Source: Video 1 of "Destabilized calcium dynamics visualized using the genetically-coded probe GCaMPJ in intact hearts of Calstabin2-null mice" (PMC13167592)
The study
The authors use transgenic mice that express the calcium sensor GCaMPJ only in heart muscle cells (αMHC promoter). They image calcium in isolated, perfused whole hearts and test what Calstabin, a protein that binds the ryanodine receptor (the calcium release channel), does there.

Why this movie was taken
It belongs to the part that looks at calcium at high magnification on the left ventricular surface of a Langendorff-perfused heart. Green is GCaMPJ fluorescence, brighter when calcium rises. It is a single panel of 512 by 512 pixels and 158 frames, with no clock or scale bar in the frames shown. The heart was pressed gently against a glass window to limit movement, without a drug to stop contraction, so some motion may remain. The file has no caption: the genotype is probably GCaMPJ with normal Calstabin2, but this is unsure, as are whether the heart had been made ischaemic, which camera was used and the frame interval (100 frames per second is given for the CMOS camera).

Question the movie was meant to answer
What calcium activity can be seen at small scale in the muscle of an intact heart, and where and when does it occur?

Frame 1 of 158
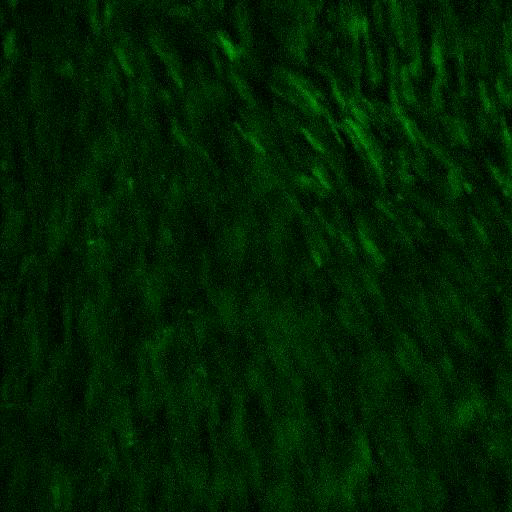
The left ventricular surface is a sheet of rod-shaped cardiomyocytes, packed side by side and coupled end to end by gap junctions, so an action potential normally recruits them almost together. In each cell, calcium entering through L-type channels opens ryanodine receptors on the sarcoplasmic reticulum; the released calcium drives contraction, then SERCA and the sodium-calcium exchanger clear it. Calstabin2 is thought to stabilise the closed receptor, limiting diastolic leak. When receptors open without an action potential, calcium can escape as local sparks or as waves travelling along one cell. The experiment asks whether such small events can be seen in intact muscle alongside the heartbeat.

At this moment most of the muscle appears to be at low calcium, probably in diastole, because GCaMPJ is dim across the field with no tissue-wide flash. The myocytes show their alignment as narrow streaks whose direction shifts across the surface, following the local fibre course. A scattered group of cells, or parts of cells, is brighter than its neighbours. These could hold raised calcium, perhaps from spontaneous release, but they could equally express more sensor or lie better in focus. Only their change over time can separate these, since stable brightness would argue against release.

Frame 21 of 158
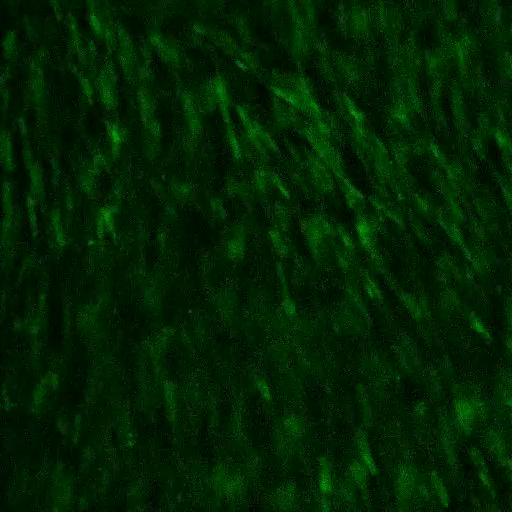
Individual myocytes are releasing calcium out of step with one another, which now favours spontaneous release over the uneven sensor expression or focus I raised earlier. Some cells bright at the start have dimmed, while others along the left side and lower edge of the field have brightened, with no tissue-wide flash. A faint curved structure among the lower left myocytes stays in place, so whole-field movement cannot explain the change, although local motion or focus shifts may contribute.

The bright zones often occupy only part of a myocyte and lie along its axis. In one lower file of cells, a short zone appears, then the activity extends and shifts further along the fibre, as a calcium wave would. Probably one cluster of ryanodine receptors opens and its calcium triggers the next, while SERCA refills the store behind. Neighbours side by side stay dim, so the release seems to remain largely within individual cells rather than being synchronised by an action potential.

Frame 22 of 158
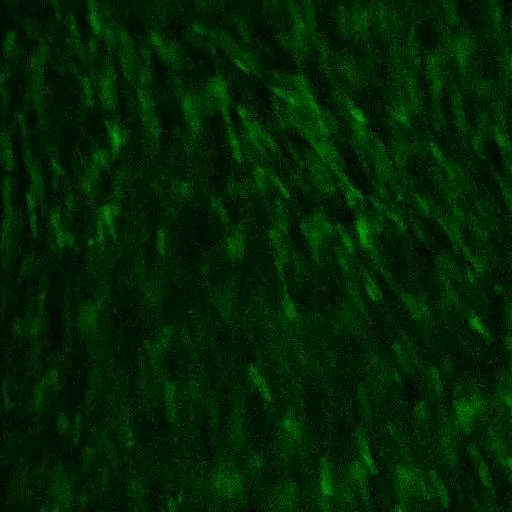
Calcium release stays confined to scattered myocytes, most of which hold nearly the same level as one frame earlier. Under it, the whole field brightens very slightly, most in the lower muscle. This is only one or two per cent of a full transient, so it is either the first trace of an action potential arriving or a video encoding effect.

The clearest change is in a myocyte in the lower middle of the field, where a short bright zone lengthens along the cell axis in both directions, faster toward its upper end, while its side-by-side neighbours stay dim. This fits ryanodine receptors being recruited in sequence outward from one starting patch, though a single step cannot prove a wave. If the zone now spans much of a myocyte, it grew by tens of micrometres; calcium waves in cardiac myocytes typically travel at about 100 micrometres per second [PMC5932313]. At 10 ms per frame the growth would be far too fast, so the frames are probably further apart, although near-simultaneous release from neighbouring sites could also contribute.

Slight brightening elsewhere, including in the upper right fibres, is too close to noise to call local release.

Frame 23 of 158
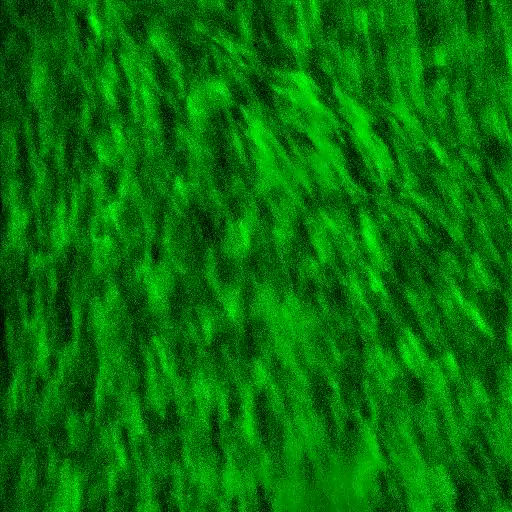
The muscle now fires together: nearly every myocyte in view raises its calcium within one frame, the first tissue-wide transient in these notes. This is what an action potential would do, opening L-type channels in each cell and triggering ryanodine receptors throughout it. Cells that were dim become bright along their length, and the scattered release zones, such as the one in the lower middle, no longer stand out. Because the relative pattern changes too, a simple jump in illumination or gain explains this poorly.

No wavefront is visible. Ventricular conduction is typically around half a metre per second, so excitation would cross such a small field in a few milliseconds at most, far faster than calcium waves spreading by diffusion. The frames cannot show whether the beat was paced, sinus or ectopic.

Contraction is already under way. The lower myocytes have jumped sideways by about one cell width, while the upper left and right muscle has moved only about a third as far, so the sheet is being deformed rather than simply carried along. A shift this small cannot brighten every cell at once, so the calcium rise stands. The dark gaps that remain may be vessels, weakly expressing cells or out-of-focus tissue.

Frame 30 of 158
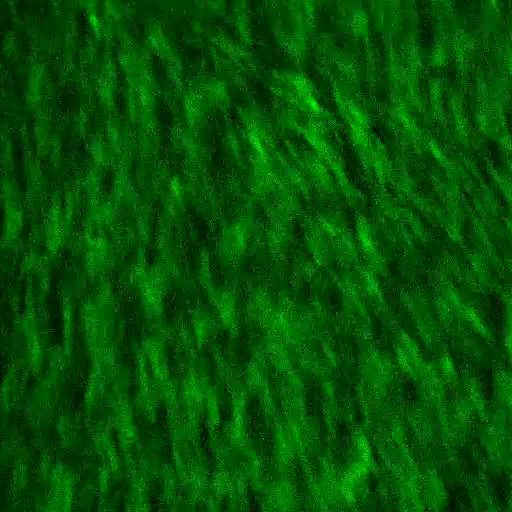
The myocytes now bring their shared calcium signal down together: GCaMPJ stays near its peak through about frame 26, then dims across the whole field to now, when a little over half of the rise remains. The rise took roughly one or two frames and the fall is spread over many, as expected when ryanodine receptors open almost at once and SERCA, helped by the sodium-calcium exchanger, then pumps calcium away. Near the peak, part of the muscle looks flat and less grainy, probably from detector saturation, so the plateau there is not real. In the left muscle, which keeps its grain, the signal peaks at frame 24 and is already falling at 25.

The movement ends much sooner than the signal. The lower myocytes spring back from their sideways jump and are within a fraction of a cell width of rest by frame 26, while GCaMPJ there is still above four fifths of its peak. Either tissue recoil is quick, or free calcium has already dropped and slow unbinding from the sensor prolongs the signal; the visible fall may therefore lag the true removal.

The streaks still brightest were bright near the peak too, so they more likely reflect sensor level or focus than new release. No separate waves appear during the decline, consistent with refractory receptors and partly emptied stores.

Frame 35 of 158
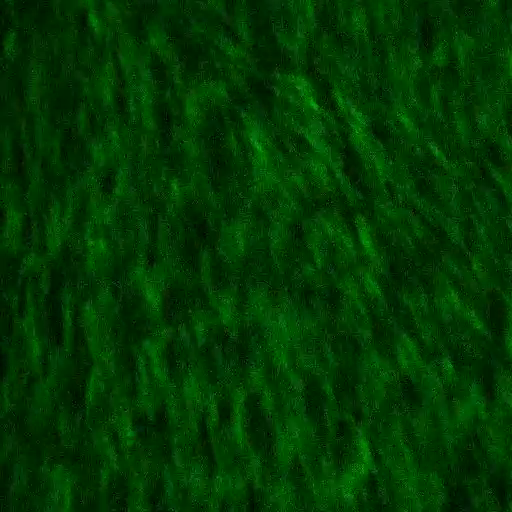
The myocytes are still clearing calcium from the same beat, and they do it together: GCaMPJ falls in every part of the muscle through frame 35, with no region left behind and no cell brightening against the trend. SERCA is probably returning most of this calcium to the sarcoplasmic reticulum, as it does in other mouse ventricle, while the exchanger exports the rest.

The brightest upper myocytes dim in proportion to their neighbours and keep their shape, supporting sensor level or focus as the reason they stand out. The scattered release zones seen before the beat have not visibly returned, so stores and receptors have probably not yet recovered enough to start waves.

The signal falls with a time constant of about seven frames. At 10 ms per frame that is about 70 ms, shorter than but within reach of the roughly 100 ms reported for GCaMP6f in the beating mouse heart [PMC6079295], so the decay alone does not exclude 10 ms. Two other clocks argue for a longer interval. Before this beat a wave in one lower cell took about six frames to run along most of a myocyte, which at 10 ms would be over ten times the usual wave speed. The muscle's movement also rose and reversed within about four frames, very brief for a mouse twitch. The interval is probably several times 10 ms.

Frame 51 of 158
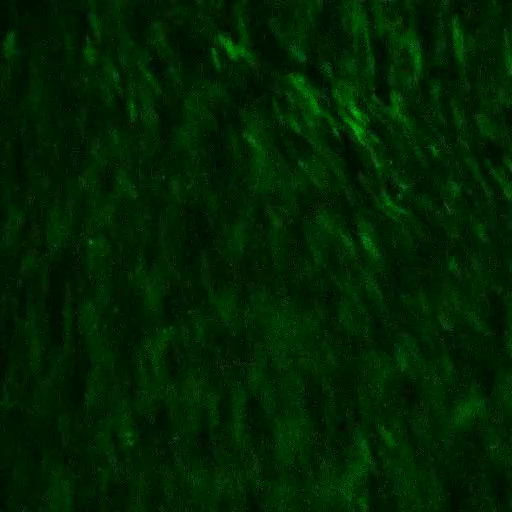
Calcium release becomes local again: while most of the muscle finishes clearing the beat, a cluster of upper myocytes starts firing independently. Around frames 38 to 40, one end of a myocyte brightens against the falling background. By frame 43 its bright zone extends along the cell while the starting end fades. Neighbours join over the next frames, and by frame 51 activity lies further down the same fibres and in cells near the upper edge, with the lower muscle still quiet.

This staggered spread fits calcium waves, probably starting as refilled stores and recovered ryanodine receptors allow release. Refocusing during relaxation could contribute but poorly explains a zone advancing along a cell. The clustering may reflect shared calcium overload or local stress; passage between cells is not shown.

The first cell was among those I attributed to sensor level or focus, which no longer suffices. Such spread also seems fast for 10 ms frames, so the interval remains uncertain.

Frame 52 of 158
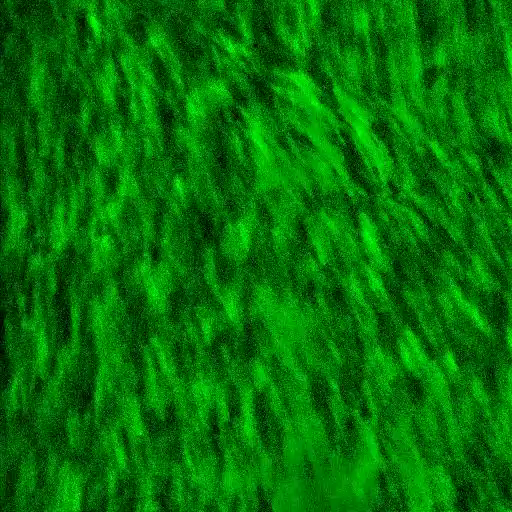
The whole sheet fires again: between frames 51 and 52 nearly every myocyte raises its calcium, including the quiet lower muscle and the upper cells that had been releasing on their own. An action potential explains this best, since the rise reaches all regions within one frame, with no spread outward from the upper cluster. The lower myocytes jump sideways again by about a cell width, as they did at the first upstroke, so excitation again leads to contraction. Local waves can depolarise cells through the sodium-calcium exchanger, but nothing here shows that they triggered this beat.

The waves lose their contrast rather than visibly stopping. Many of the active upper myocytes remain bright, so their stores were probably not exhausted. The short zones near the upper edge and further down the active fibres no longer stand out; receptor refractoriness or local depletion could contribute, but the raised background and the movement could do the same.

The upstrokes are 29 frames apart. At 10 ms per frame that would be about 205 beats per minute. Unpaced mouse hearts perfused at room temperature can beat at only about 1.4 per second, or 84 per minute [PMC4290493], which would suit frames of about 25 ms, so the rate cannot fix the interval.

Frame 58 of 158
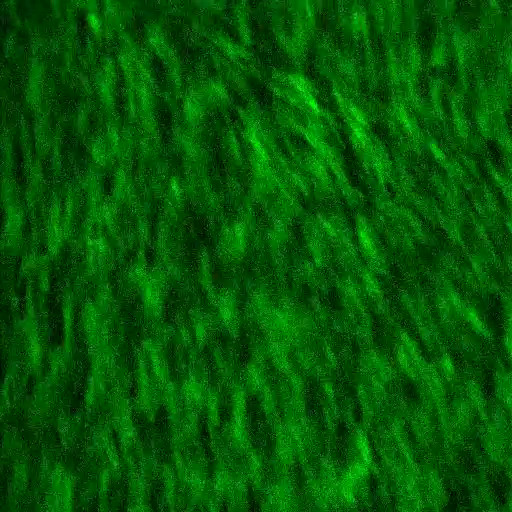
The second beat follows the same course as the first: the myocytes hold their calcium high through frames 53 and 54, then clear it together, with GCaMPJ falling across the whole sheet from frame 55 to now. SERCA probably does most of this, refilling the stores, while the exchanger exports the rest. The right and lower muscle again loses its grain near the peak, probably from saturation, so peak size cannot be compared between cells or beats.

The upper myocytes that fired on their own before this beat stay brightest but now dim along with their neighbours, and no zone advances along any cell. The action potential has probably brought their receptors into step by leaving them refractory, with stores partly emptied. A bright patch in the lower right muscle stands out as its surroundings fade, but it does not spread, so new release is not needed to explain it.

The lower myocytes, thrown sideways by about a cell width at the upstroke, spring back to rest by about frame 55 or 56, while GCaMPJ is still high. The movement is locked to the upstroke just as in the first beat, which suggests that excitation-contraction coupling is intact; its early end again suggests that the sensor signal outlasts the twitch.

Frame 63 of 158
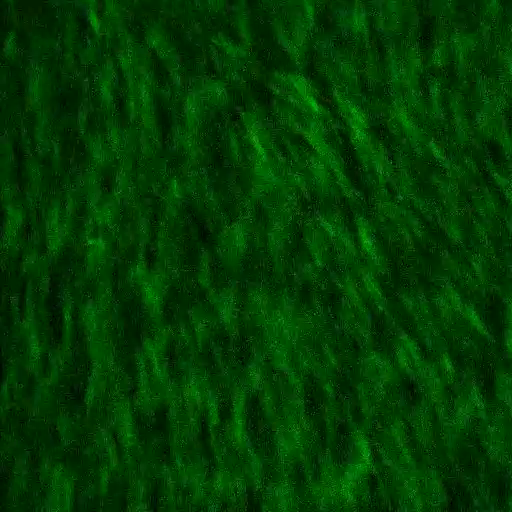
The myocytes keep clearing the second beat's calcium, with no local release yet: GCaMPJ falls steadily in every part of the muscle from frame 58 to 63, and no zone brightens or advances along a cell. SERCA is probably refilling the stores in all the cells together, while sensor unbinding may slow the visible fall.

The upper myocytes that fired independently before this beat still stand out, but they dim along with their neighbours. After the first beat, cells in this area also faded in step and then released calcium, so a proportional fall says little about whether they will fire again. The patch in the lower right muscle fades in place, further evidence against a wave there.

The sheet is now 11 frames past its upstroke. After the first beat, the first local release came about 15 frames after the upstroke, so this quiet fits stores and ryanodine receptors that are still recovering.

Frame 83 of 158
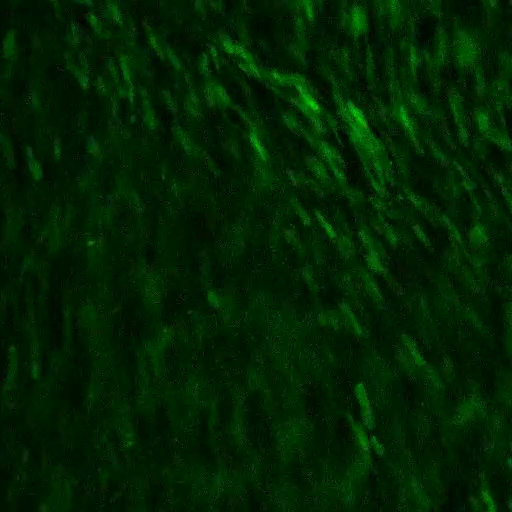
The myocytes return to local release as the second beat's calcium clears, and the same upper group leads. Between frames 66 and 70, short zones brighten there against the falling background, 14 to 18 frames after the upstroke. The first beat gave a similar delay, which supports recovery of stores and ryanodine receptors setting when release can restart. By frame 73 one upper myocyte's bright zone has moved down its axis, as a calcium wave would, and its neighbours follow out of step.

Release then appears in more cells toward the upper edge and down the same fibres. By frame 83 isolated zones also light up in the lower right muscle and on the left, with dim cells between them. No continuous front links them, so each cell probably reaches threshold on its own, the upper ones soonest, perhaps because they are calcium-overloaded.

No third beat has come 31 frames after the last upstroke, already beyond the previous 29-frame interval; this longer diastole may let slower cells join.

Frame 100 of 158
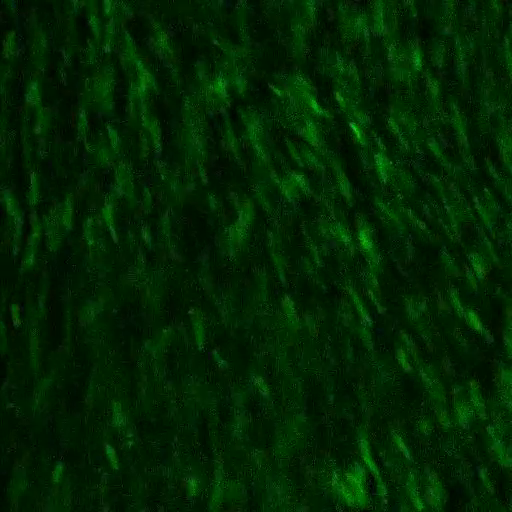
With no third beat, the resting muscle has passed from one leading group of releasing myocytes to many cells firing out of step. Frame 100 is 48 frames past the last upstroke, and none of the sampled frames shows a tissue-wide rise, so the beating is irregular, whatever the cause.

The upper myocytes that led fade by about frames 91 to 94, while zones appear in cells along the left and upper left, then in a lower right cluster by frames 97 to 100. The lower middle stays mostly quiet. This fits stores refilling at different rates, with each cell reaching its release threshold in its own time.

In one upper right file, release in one myocyte is followed by frame 86 by a zone just beyond its end, and the two form a nearly continuous line by frame 89. Calcium passing between cells is possible, but near-coincident independent firing is too.

By frame 100, short bright zones return among the upper leaders, probably a second release after their stores recovered, without an intervening beat.

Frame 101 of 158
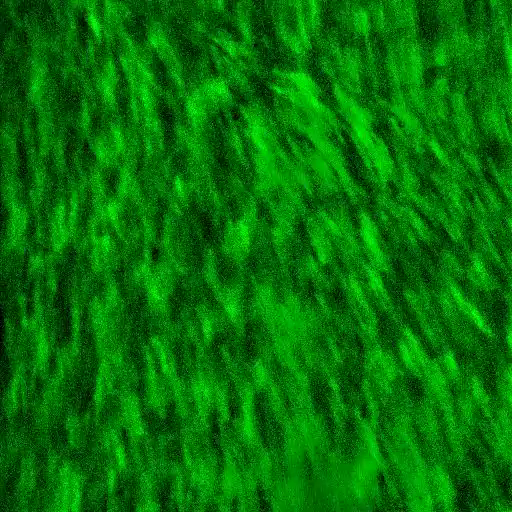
The third beat arrives: between frames 100 and 101 nearly every myocyte raises its calcium, as an action potential would make it do. The lower left and lower middle muscle, mostly quiet through the long diastole, brightens along whole cells at once, so its sensor and stores were working and those cells simply had not released much on their own. The asynchronous release elsewhere did not build up gradually into this rise, and no origin is visible in the field.

Several short zones lit before the beat, such as one at the left edge, no longer stand out from the muscle around them. That fits local release better than high sensor level, but contraction has again displaced the lower myocytes by about a cell width and the upper ones by much less, so brightness at a fixed place in the lower muscle does not follow the same cell across this frame.

This upstroke follows the second by 49 frames, against 29 before. That is less than double, so one dropped beat in a steady rhythm fits poorly; the second beat may have been early or this one late, but three beats cannot decide.

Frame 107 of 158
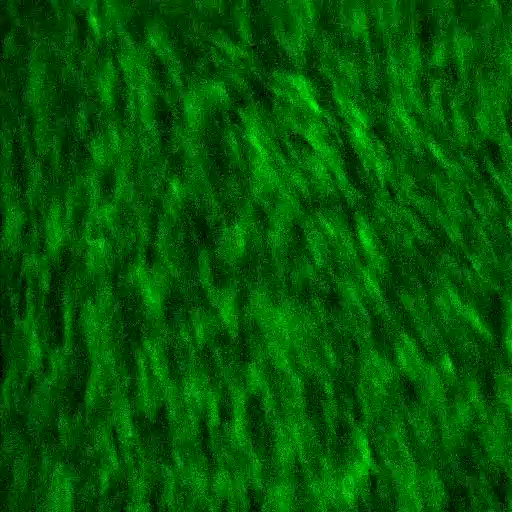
The third beat resets the muscle as the earlier ones did: myocytes that had been releasing out of step hold their calcium high together through frames 102 and 103, then clear it together from frame 104 to now. The timing from upstroke to decline matches the second beat within a fraction of a frame despite the much longer diastole, so calcium removal, probably mostly by SERCA, looks little altered by the pause or by the release during it, although slow sensor unbinding could hide a small difference. Whether the stores were fuller or partly drained cannot be told, because much of the right and lower muscle again loses its grain near the peak, probably from saturation.

No zone advances along a cell as calcium falls, which fits receptors still refractory six frames after the upstroke. The lower right patch seen after the second beat stands out again and fades in place, favouring sensor level or focus there. The lower left myocytes, displaced by about a cell width at the upstroke, have sprung back to rest within about four to six frames, so the muscle has relaxed mechanically while much of the sensor signal remains.

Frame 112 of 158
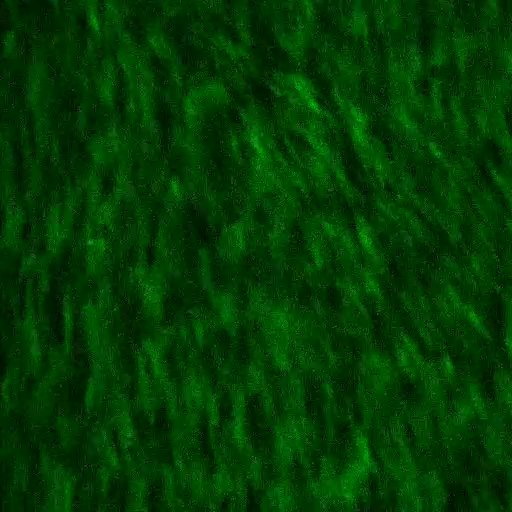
The myocytes are still clearing the third beat's calcium in step. GCaMPJ falls in every part of the muscle through frame 112, and no zone brightens or lengthens along a cell. The lower right and left-hand cells that were releasing just before this beat dim alongside the lower middle cells that had stayed mostly quiet, so earlier diastolic release has not visibly slowed removal, probably mainly by SERCA.

The upper myocytes, which had begun a probable second release by frame 100, remain brightest but fade in place. The beat has therefore interrupted their separate cycle, most likely by leaving ryanodine receptors refractory and stores partly emptied.

This is 11 frames past the upstroke, a point at which the muscle was also quiet after the second beat. If recovery from the last beat, rather than the length of the preceding pause, sets the delay, local release should return after roughly 14 to 18 frames, near frames 115 to 119, probably in the upper group first.

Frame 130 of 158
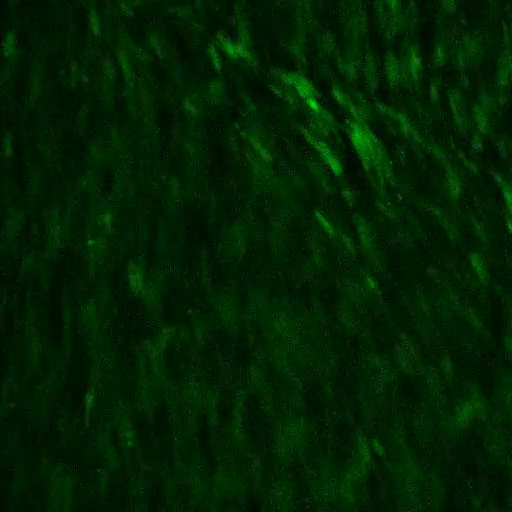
The upper myocytes restart local release on the predicted schedule. They show no clear zone at frame 114 to 115, but at frame 116, 15 frames after the upstroke, one lights a small spot that lengthens along its cell by 119. The delay is similar after all three beats despite the long pause before this one, which supports recovery of stores and ryanodine receptors since the last beat as the timer. The falling background could also set when a weak release becomes visible. This is also one of the first places to fire after the second beat, but not after the first, so some sites are repeatedly ready early without being obligatory leaders.

That first zone fades by about frame 124, then another appears just beyond it on the same axis and lengthens by frame 130, either in an adjoining cell or as renewed release. Farther down the fibres, a spot at frame 124 stretches steadily along its cell over the next five or six frames, as a calcium wave would, while its starting end fades. Bordering files stay active over several frames, probably overlapping releases from several cells.

By frame 130, cells toward the upper right and a few on the left have joined, while the lower middle again stays mostly quiet. This repeated pattern suggests a lasting regional difference in release threshold or calcium load. No fourth beat is visible.

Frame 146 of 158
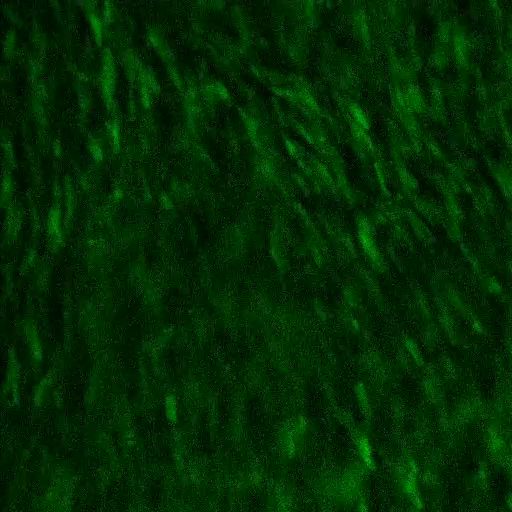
Release is now spreading from the upper leaders to myocytes over much of the muscle, still out of step, as in the long pause before the third beat. This repeat in a second pause supports the idea that slower cells reach their release threshold when given time, probably as their stores refill. The upper leaders lose intensity, while one broad zone shifts down its axis between frames 130 and 143, as a calcium wave would. Just beyond that group, one myocyte brightens by frame 135 and stays lit to 146, suggesting sustained or overlapping release, although slow sensor unbinding may prolong it.

Cells in the upper left and along the left join by frames 138 to 143. In the lower right, a spot at frame 133 stretches along its cell by 138, and nearby cells follow.

Between frames 145 and 146, in a single step, calcium signal also rises diffusely over the whole field, including in the lower middle that had stayed quiet. No local zones explain this, so it is probably the foot of a fourth beat, 45 frames after the third, caught before the muscle has begun to move. The rise is somewhat stronger toward the lower muscle, which could mean that excitation or release starts earlier there, but row-by-row camera readout could give the same gradient.

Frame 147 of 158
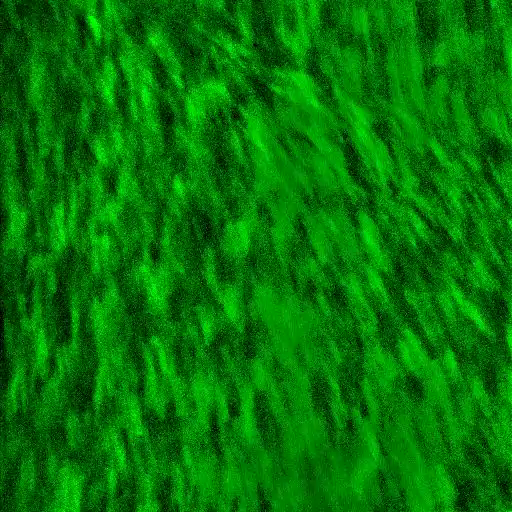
The fourth beat arrives: nearly every myocyte raises its calcium between frames 146 and 147, as an action potential opening L-type channels across the sheet would make it do. The lower middle cells, again mostly silent through the pause, brighten along their whole length. The diffuse rise there at frame 146 was therefore probably the foot of this beat, caught early in the upstroke, rather than deeper release or a gain change.

Short release zones on the left and lower left lose their contrast within the recruited muscle, as before earlier beats. No front spreads from the releasing cells, so nothing shows that they triggered this beat, although an origin outside the field cannot be excluded. Flat areas in the middle and lower right probably mark saturation.

Upstroke intervals are now 29, 49 and 46 frames. The similar last two make an early second beat likelier than a late third, but four beats cannot establish the rhythm.

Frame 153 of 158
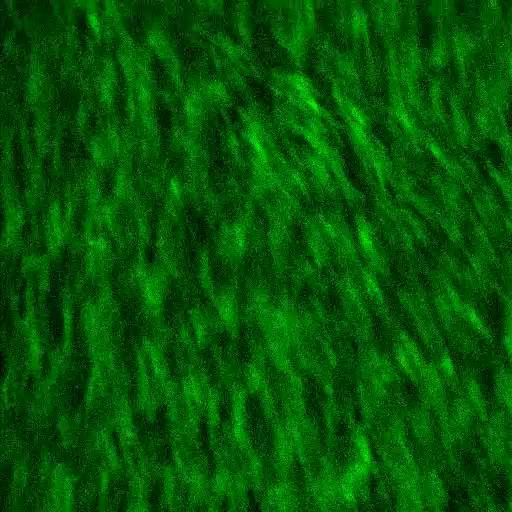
The fourth beat runs the same course as the others. Calcium peaks around frame 148, stays high through 149, then falls together across the sheet from frame 150 to now. The loss of grain in the right and lower muscle is widest at frame 148 and nearly gone by 150, so frame 147 was probably still on the upstroke, although saturation hides the exact peak. The similar timing after short and long pauses suggests that removal, probably mostly by SERCA, is little changed by preceding diastolic release.

The upper myocytes stay brightest but fade in place, and no zone advances along a cell, as expected while ryanodine receptors and stores recover. The curved lower right patch again outlasts its surroundings without spreading, supporting sensor level or focus. The lower left myocytes, again thrown sideways by about a cell width at the upstroke, are back at rest by about frame 151, long before the sensor signal has fallen, as after every beat here.

If the earlier delay of 14 to 18 frames holds, local release would restart near frames 161 to 165, after this recording ends.

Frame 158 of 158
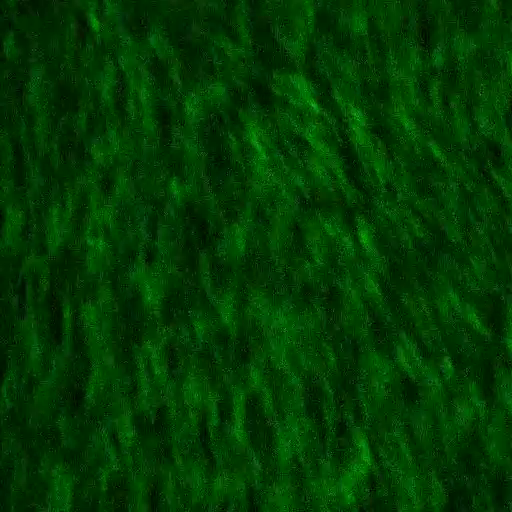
The myocytes are still clearing the fourth beat's calcium in step when the recording ends. GCaMPJ falls steadily in every part of the muscle through frame 158, probably as SERCA refills the stores, with sensor unbinding perhaps slowing the visible decline. The upper leaders and the curved lower right patch fade in place, and no zone brightens or lengthens along a cell. At 11 frames past the upstroke, the muscle was equally quiet after the second and third beats, so this silence fits receptors and stores still recovering. Whether the upper cells would lead again cannot be seen.

Across the movie, the muscle alternates between two kinds of release: synchronous transients across the sheet, and out-of-step, wave-like release within single myocytes during diastole. The second starts repeatedly in the upper group and spreads to more cells during long pauses. Calcium overload or leaky ryanodine receptors could explain it, but without a comparison heart the movie cannot show Calstabin2's part.

